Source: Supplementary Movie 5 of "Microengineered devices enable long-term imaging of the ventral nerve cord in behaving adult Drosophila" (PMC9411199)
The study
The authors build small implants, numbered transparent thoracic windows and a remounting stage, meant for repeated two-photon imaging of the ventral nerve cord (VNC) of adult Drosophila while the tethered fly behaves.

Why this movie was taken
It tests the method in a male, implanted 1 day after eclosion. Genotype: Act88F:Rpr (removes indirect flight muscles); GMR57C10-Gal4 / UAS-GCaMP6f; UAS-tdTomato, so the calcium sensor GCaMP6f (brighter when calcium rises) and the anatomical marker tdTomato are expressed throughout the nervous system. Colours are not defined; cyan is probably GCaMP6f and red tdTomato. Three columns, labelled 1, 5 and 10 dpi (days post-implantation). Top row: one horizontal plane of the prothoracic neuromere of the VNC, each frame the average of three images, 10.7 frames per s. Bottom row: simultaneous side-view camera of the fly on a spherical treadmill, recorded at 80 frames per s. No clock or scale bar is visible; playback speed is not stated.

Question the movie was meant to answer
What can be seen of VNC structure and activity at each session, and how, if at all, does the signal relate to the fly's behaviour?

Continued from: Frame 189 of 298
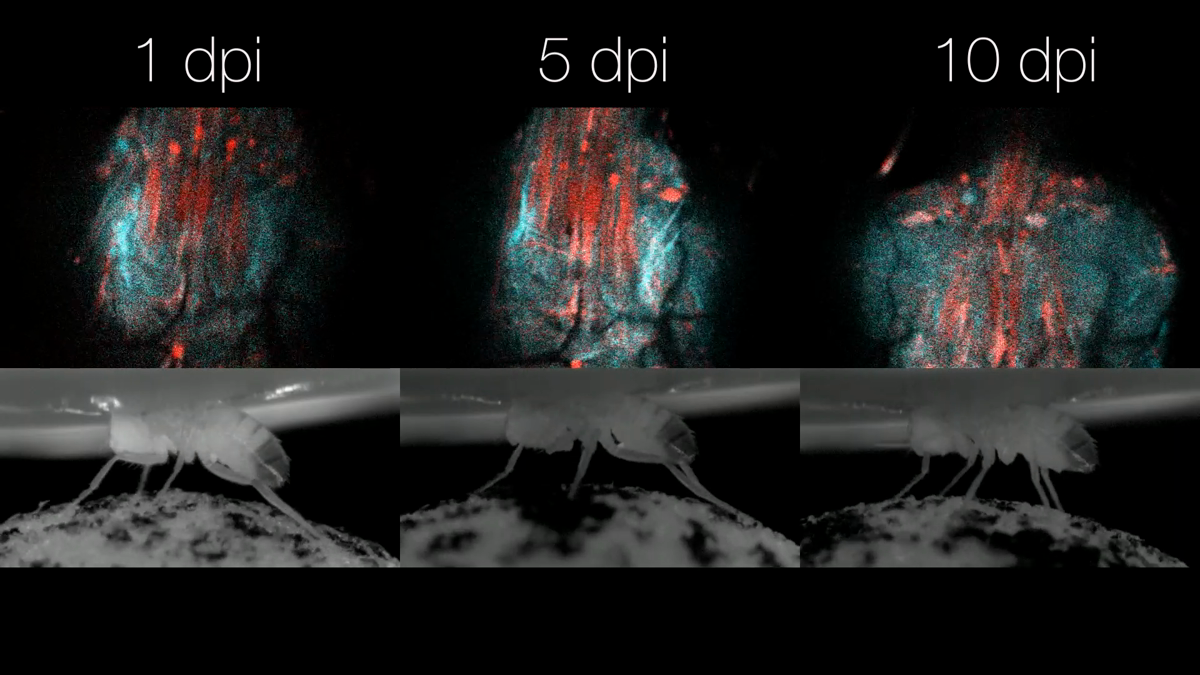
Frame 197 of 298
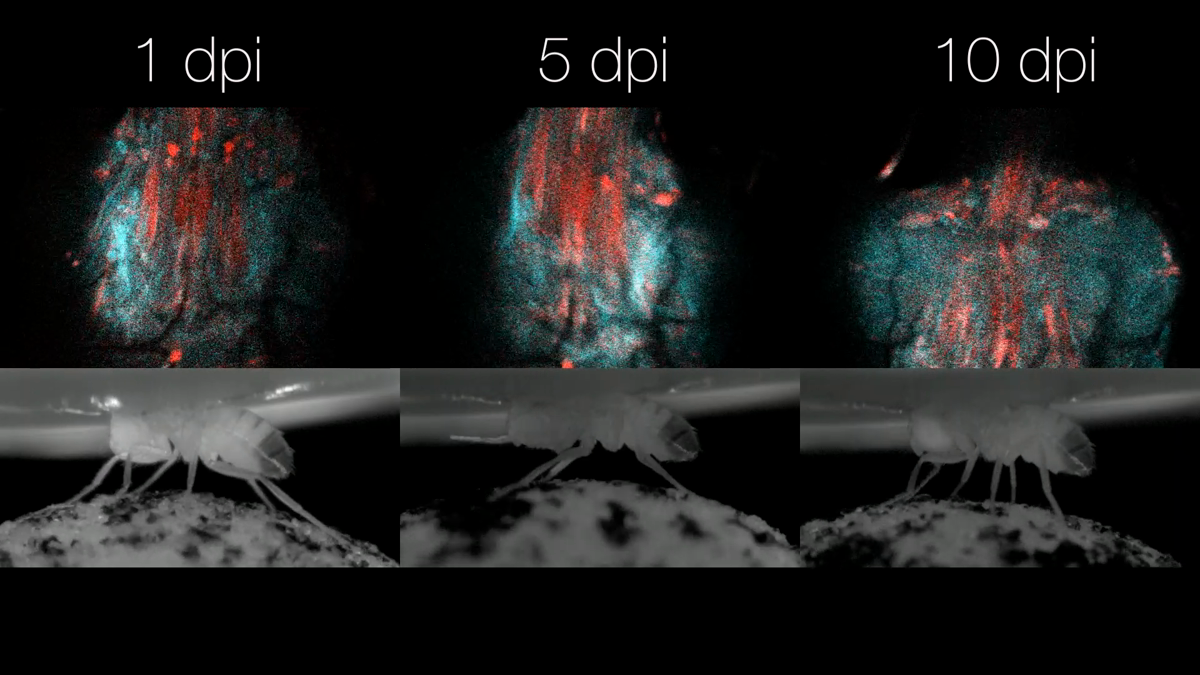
At 5 dpi the cord shifts again before the fly's most striking foreleg movement. The oblique GCaMP6f-rich fibres stay sharp while the middle legs change stance, then merge into a broader band as tdTomato tracts and dark branches soften, with both hind legs still on the ball. Only afterwards is a foreleg seen stretched straight forward, by which time the tracts have blurred further. The reach therefore did not start the displacement, although its muscles may have added to it; bracing by other legs or thoracic tension is a likelier guess. The band stays bright but loses its fibre detail, so a foreleg-related calcium rise cannot be isolated.

At 10 dpi the anterior tdTomato landmarks rearrange during a foreleg lift and stay rearranged after it returns, and the small GCaMP6f-rich patch fades with them. At 1 dpi the one-sided band outlasts a foreleg reach without a clear rise. The foreleg neuromere stays visible, but foreleg movement still has no separable calcium signature.

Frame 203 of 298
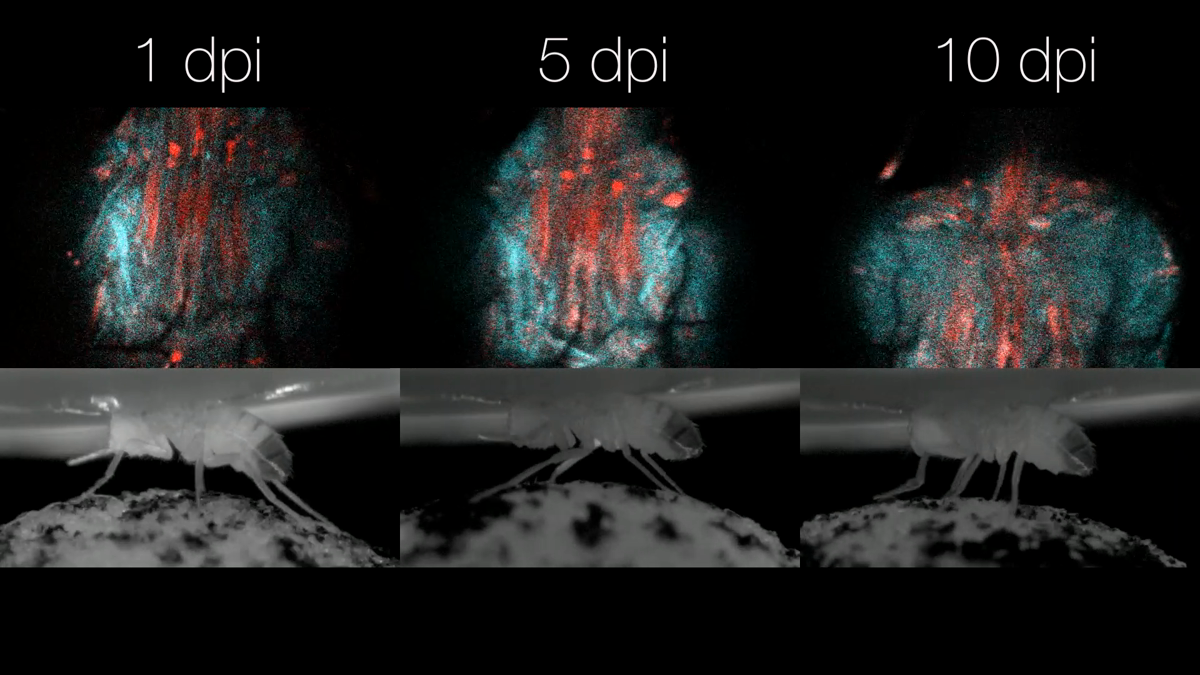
At 5 dpi the cord moves back toward a more symmetrical view as the fly draws in its outstretched foreleg, and keeps moving while a foreleg remains off the ball. The tdTomato tracts first soften, then sharpen with a cluster of small tdTomato-positive spots, perhaps cell bodies, on both sides of the anterior midline. Fine oblique GCaMP6f-rich fibres appear on both sides. One flank gains signal as the other loses its broad bright band, so the cord has probably rolled or tilted as well as shifted depth, rather than one side falling silent.

Bright transverse fibres also cross the posterior midline. They were not bright in the earlier views with the most similar tdTomato anatomy, and tdTomato there is no brighter now. Calcium has therefore probably risen in this crossing pathway as the fly began to extend its forelegs, although a small remaining plane difference could add to it.

At 1 dpi a foreleg lifts forward, and the GCaMP6f band brightens only about as much as tdTomato does, so no foreleg-related calcium is separable; pooled signal could hide a few active neurons. At 10 dpi a foreleg lifts and returns as the ball turns backward; the midline-adjacent GCaMP6f-rich patch is lost as tdTomato landmarks rearrange, which favours movement.

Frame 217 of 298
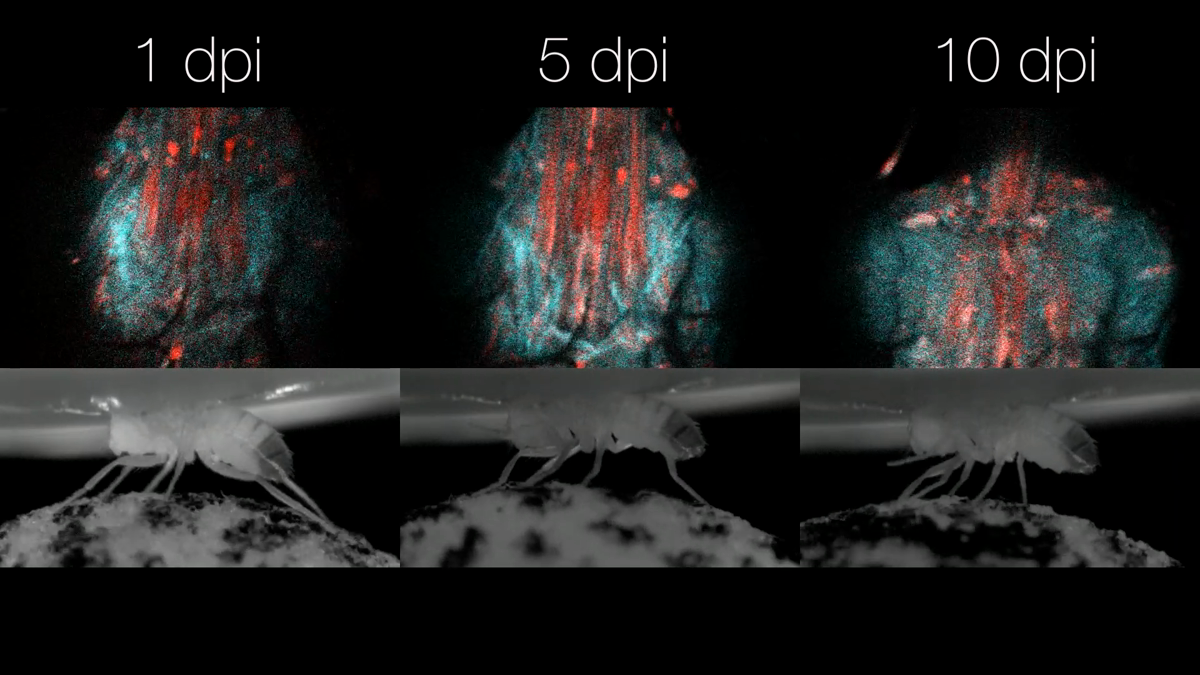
At 5 dpi the fly lifts a foreleg off the ball while its cord stays nearly still, and the ball turns backward beneath it. The cluster of tdTomato spots, the oblique fibres and the posterior transverse fibres all remain recognisable, and posterior GCaMP6f holds a steady level rather than rising with this lift. That level is still higher than in earlier views with similar tdTomato anatomy, so raised calcium may outlast single foreleg movements. Foreleg motor neurons must be active, but pooling nearly all neurons in one plane could hide brief responses.

The cord shifts only later, as the foreleg comes down and a hind leg is repositioned along the ball. A tdTomato spot enters at the posterior midline, the anterior spots thin out and the tracts lengthen into sharp parallel bundles. Hind-leg or trunk muscle force is a plausible driver, though the timing is only correlation.

At 1 dpi the GCaMP6f band ends broader and softer as the tracts and dark branches change too, with all visible legs on the ball. At 10 dpi the ball also turns backward, and lateral GCaMP6f holds steady above its level during the earlier pause. The midline-adjacent patch returns with rearranged tdTomato landmarks during a late foreleg lift, again favouring movement for that patch.

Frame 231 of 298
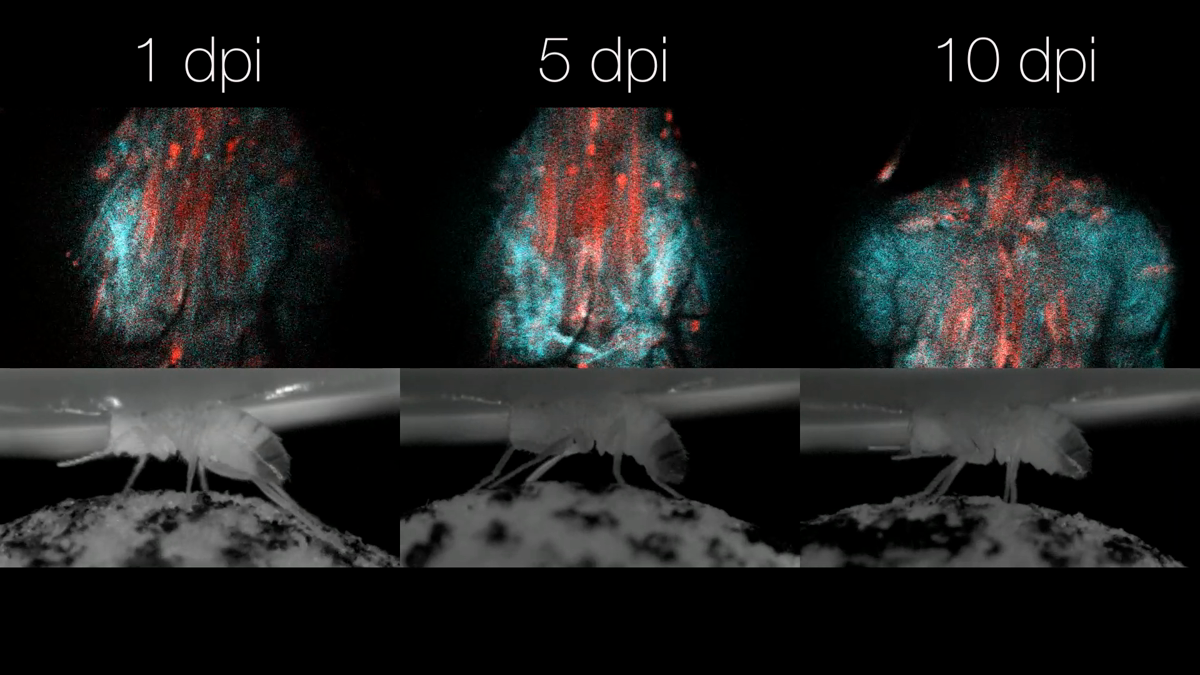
At 10 dpi the foreleg neuromere shows a behaviour-related calcium candidate. The fly stops stepping, raises both forelegs off the ball and holds them together in front of the body, a posture that fits foreleg rubbing. GCaMP6f climbs in the lateral neuropil on both sides, by nearly a fifth on one side, while tdTomato becomes slightly dimmer. The anterior tdTomato landmarks rearrange a little, so position may contribute, but a plane change would have to brighten one marker while dimming the other. Foreleg touch, proprioception or motor commands could raise calcium there.

At 5 dpi a foreleg is also raised, and posterior GCaMP6f increases strongly in the transverse and oblique fibres and the neuropil beside them. tdTomato falls in the same tissue, and earlier views with the most similar tdTomato pattern lack this brightness. A calcium rise is therefore likely, with some help from the early cord shift that replaces the parallel tracts. It persists as the legs change pose and the abdomen finally curls down; abdominal bending follows the displacement, so it cannot have started it.

At 1 dpi the GCaMP6f band sharpens before the foreleg reach and softens during it, along with small changes in lateral tdTomato spots, again giving no foreleg-linked rise.

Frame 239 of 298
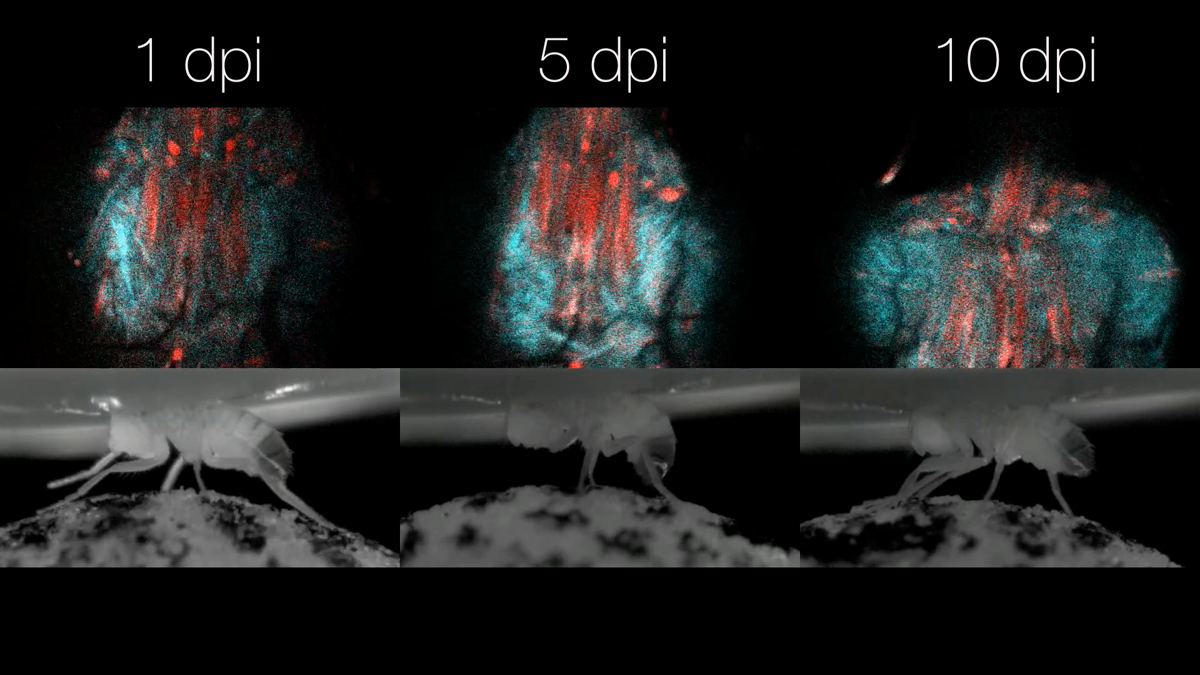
At 5 dpi the fly curls its abdomen down and keeps it there, and by the end its hind legs work close to the tip, probably grooming again. The cord moves in steps as this posture develops: tdTomato tracts and the dark midline branch change shape with the early curl, then a lateral tdTomato patch enters on one side and brightens while the anterior spots thin out and the posterior transverse fibres blur. Here abdominal bending accompanies displacement from early on, consistent with abdominal tension or internal pressure contributing, though the legs change pose too.

At 10 dpi the lateral neuropil GCaMP6f stays strong as the forelegs touch the ball, lift once more and return. Calcium therefore does not follow each lift. This interval is short and the forelegs were off the ball just before it, so a sustained response to foreleg use is still compatible with the signal.

At 1 dpi the GCaMP6f band sharpens into a longer streak after the foreleg comes down and persists as one lifts again. Slight tract changes suggest focus contributes, so a calcium rise remains unproven.

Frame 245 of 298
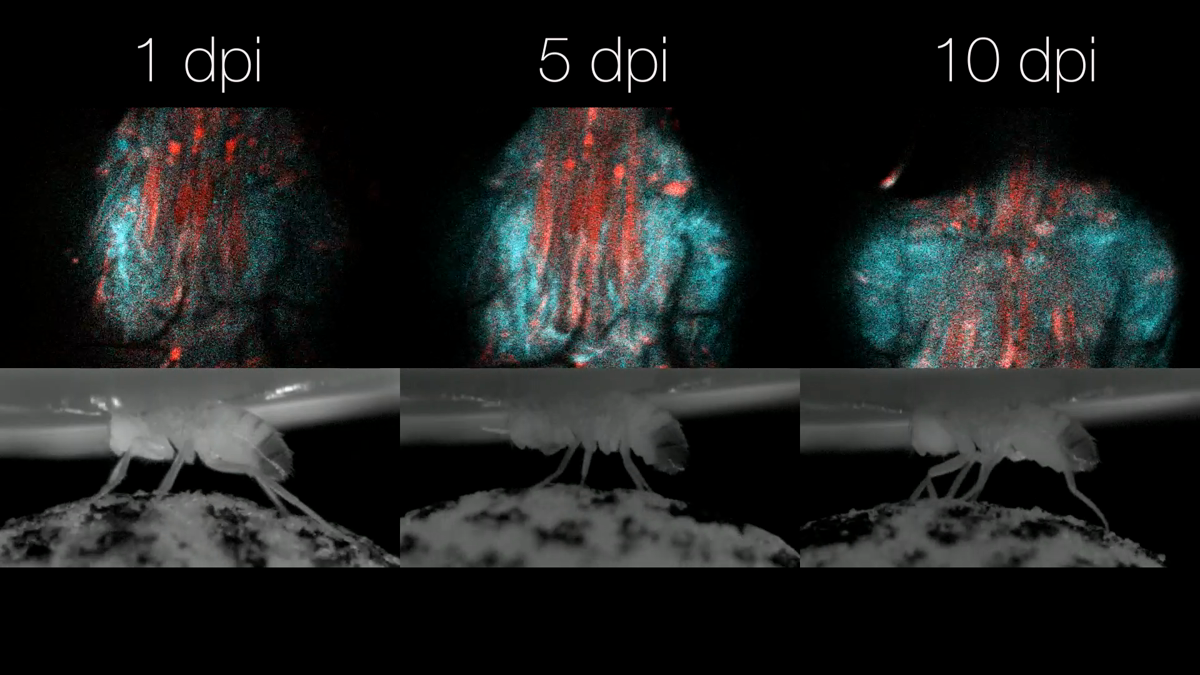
At 5 dpi the cord starts shifting while the abdomen is still curled, then shifts further as the fly ends its probable grooming, raises its abdomen, puts its hind legs back on the ball and reaches a foreleg forward. Visible abdominal posture therefore does not fix cord position; muscle tension or internal pressure could change before the body uncurls. The anterior tdTomato spots and lateral patch stay recognisable, but the tracts extend further posteriorly and separate into finer bundles, so the cord has probably tilted rather than simply changed depth.

In the lateral neuropil beyond the dark branch on that side, GCaMP6f brightens in steps and ends strong, while the band medial to it fades. A calcium rise is possible, but it begins before the foreleg reach and the anatomy changes with it.

At 1 dpi the GCaMP6f streak persists without brightening through a straight foreleg reach, then softens once the leg is down. At 10 dpi lateral GCaMP6f stays strong as the legs change stance and the posterior tracts blur and recover, again favouring sustained signal over a foreleg-linked response.

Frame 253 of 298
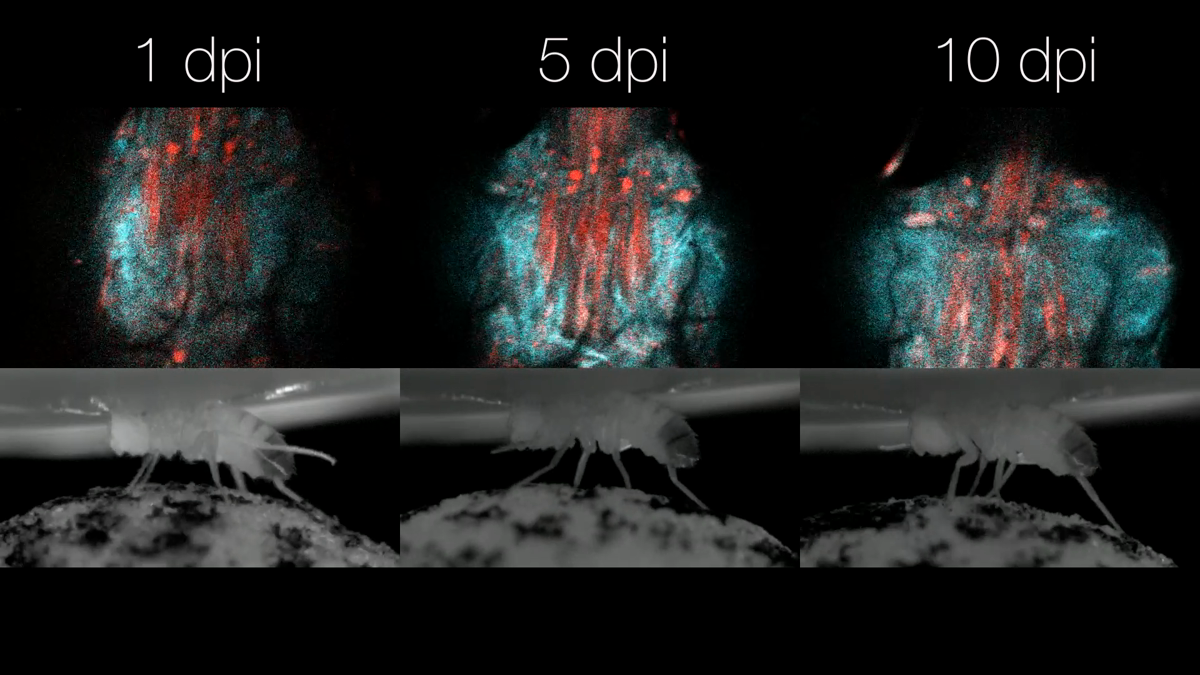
At 10 dpi the cord rearranges in stages, but its strong GCaMP6f is not only a matter of position. The dark, probably tracheal, branches and posterior tdTomato tracts blur first, and signal outside the dark branch on one side fades. A tdTomato-rich patch then sharpens in the anterior flank as the tracts lengthen forward. When the tdTomato pattern has largely returned to its early form, GCaMP6f is still about a sixth brighter than in matching views near the start, with tdTomato unchanged. Raised calcium probably persists while the fly steps backward, with movement changing where it is seen. The foreleg is seen stretched forward only in the last view, so it did not start the shift.

At 5 dpi the fly now stands with the ball nearly still and lifts a foreleg again and again. The cord returns to its familiar view: the tdTomato spots cluster anteriorly, and the posterior transverse and then oblique GCaMP6f-rich fibres sharpen. The one-sided lateral rise seen at frame 245 partly reverses, which fits tilt, but GCaMP6f remains well above earlier matching views, so calcium is probably raised too.

At 1 dpi the fly swings a hind leg straight back. The main tdTomato landmarks barely move, and the GCaMP6f streak softens without brightening. Hind-leg motor circuits lie mainly in the metathoracic neuromere, so this plane could miss them.

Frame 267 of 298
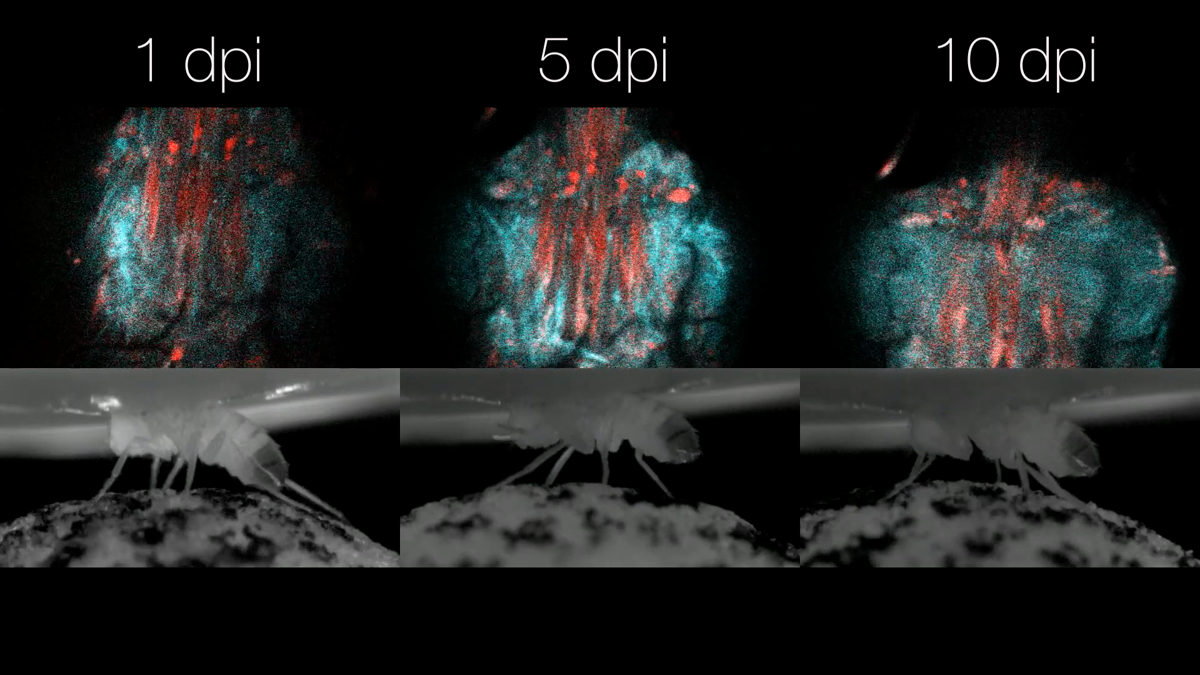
At 5 dpi the fly stands on a nearly motionless ball and repeatedly holds a foreleg off it, while its middle and hind legs stay planted. The head is hidden, so foreleg or head grooming is a guess. GCaMP6f remains high in the posterior transverse and oblique fibres and the neuropil beside them, well above earlier views with similar tdTomato anatomy. It then strengthens in the anterior lobe on one side as a nearby tdTomato patch brightens and the tracts reshape. Tilt probably explains that last, one-sided change, whereas the sustained posterior signal is better explained by raised calcium during foreleg use.

At 1 dpi the fly alternates straight-back hind-leg lifts with stance and raises a foreleg between them. The one-sided band does not follow these lifts: it is sharpest and most fibrous with both visible hind legs back on the ball, and is broader during each lift. The dark branches and nearby tdTomato fibres sharpen at the same moment, so a slight focal shift is the likelier cause.

At 10 dpi a hind leg also swings straight back and returns, with no matching GCaMP6f rise. Lateral GCaMP6f weakens on both sides while overall tdTomato brightness holds steady, so calcium may be falling, though anterior tdTomato landmarks shift as well. It stays above its level during the pause near frame 170.

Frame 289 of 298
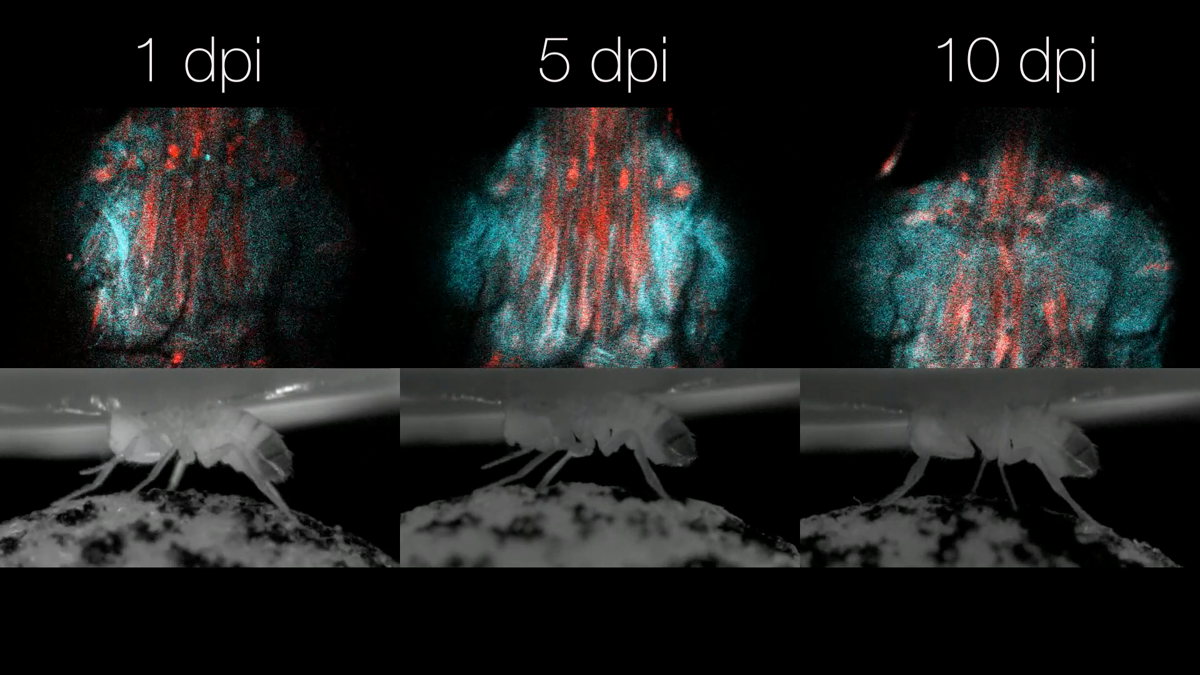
At 10 dpi calcium rises again as stepping becomes vigorous. GCaMP6f climbs by about a fifth in the anterior patches and by about a tenth in the lateral neuropil, while tdTomato brightness hardly changes and its pattern moves back toward the early view. A hind leg swings back off the ball with the tracts still distinct; they soften once the legs are spread in a new stance and then recover, with GCaMP6f still raised. As in the earlier walking bout, signal grows with leg activity, though feedback, motor and descending neurons cannot be separated.

At 5 dpi the fly still stands on a nearly still ball and raises a foreleg at intervals. The anterior tdTomato spots and posterior transverse fibres stay recognisable early on; a similar raised foreleg at the end accompanies a different view. The tracts have lengthened into parallel bundles, the spots have thinned, and broad GCaMP6f bands flank both sides. This late widening arrives with new anatomy, so a shift through the focal plane, probably from trunk tension or internal pressure, contributes to it on top of a signal that was already high.

At 1 dpi the one-sided band broadens while the fly is in stance, then sharpens into a fibrous streak as the forelegs extend forward. The tracts and lateral tdTomato spots change too, so this does not establish foreleg-related calcium.

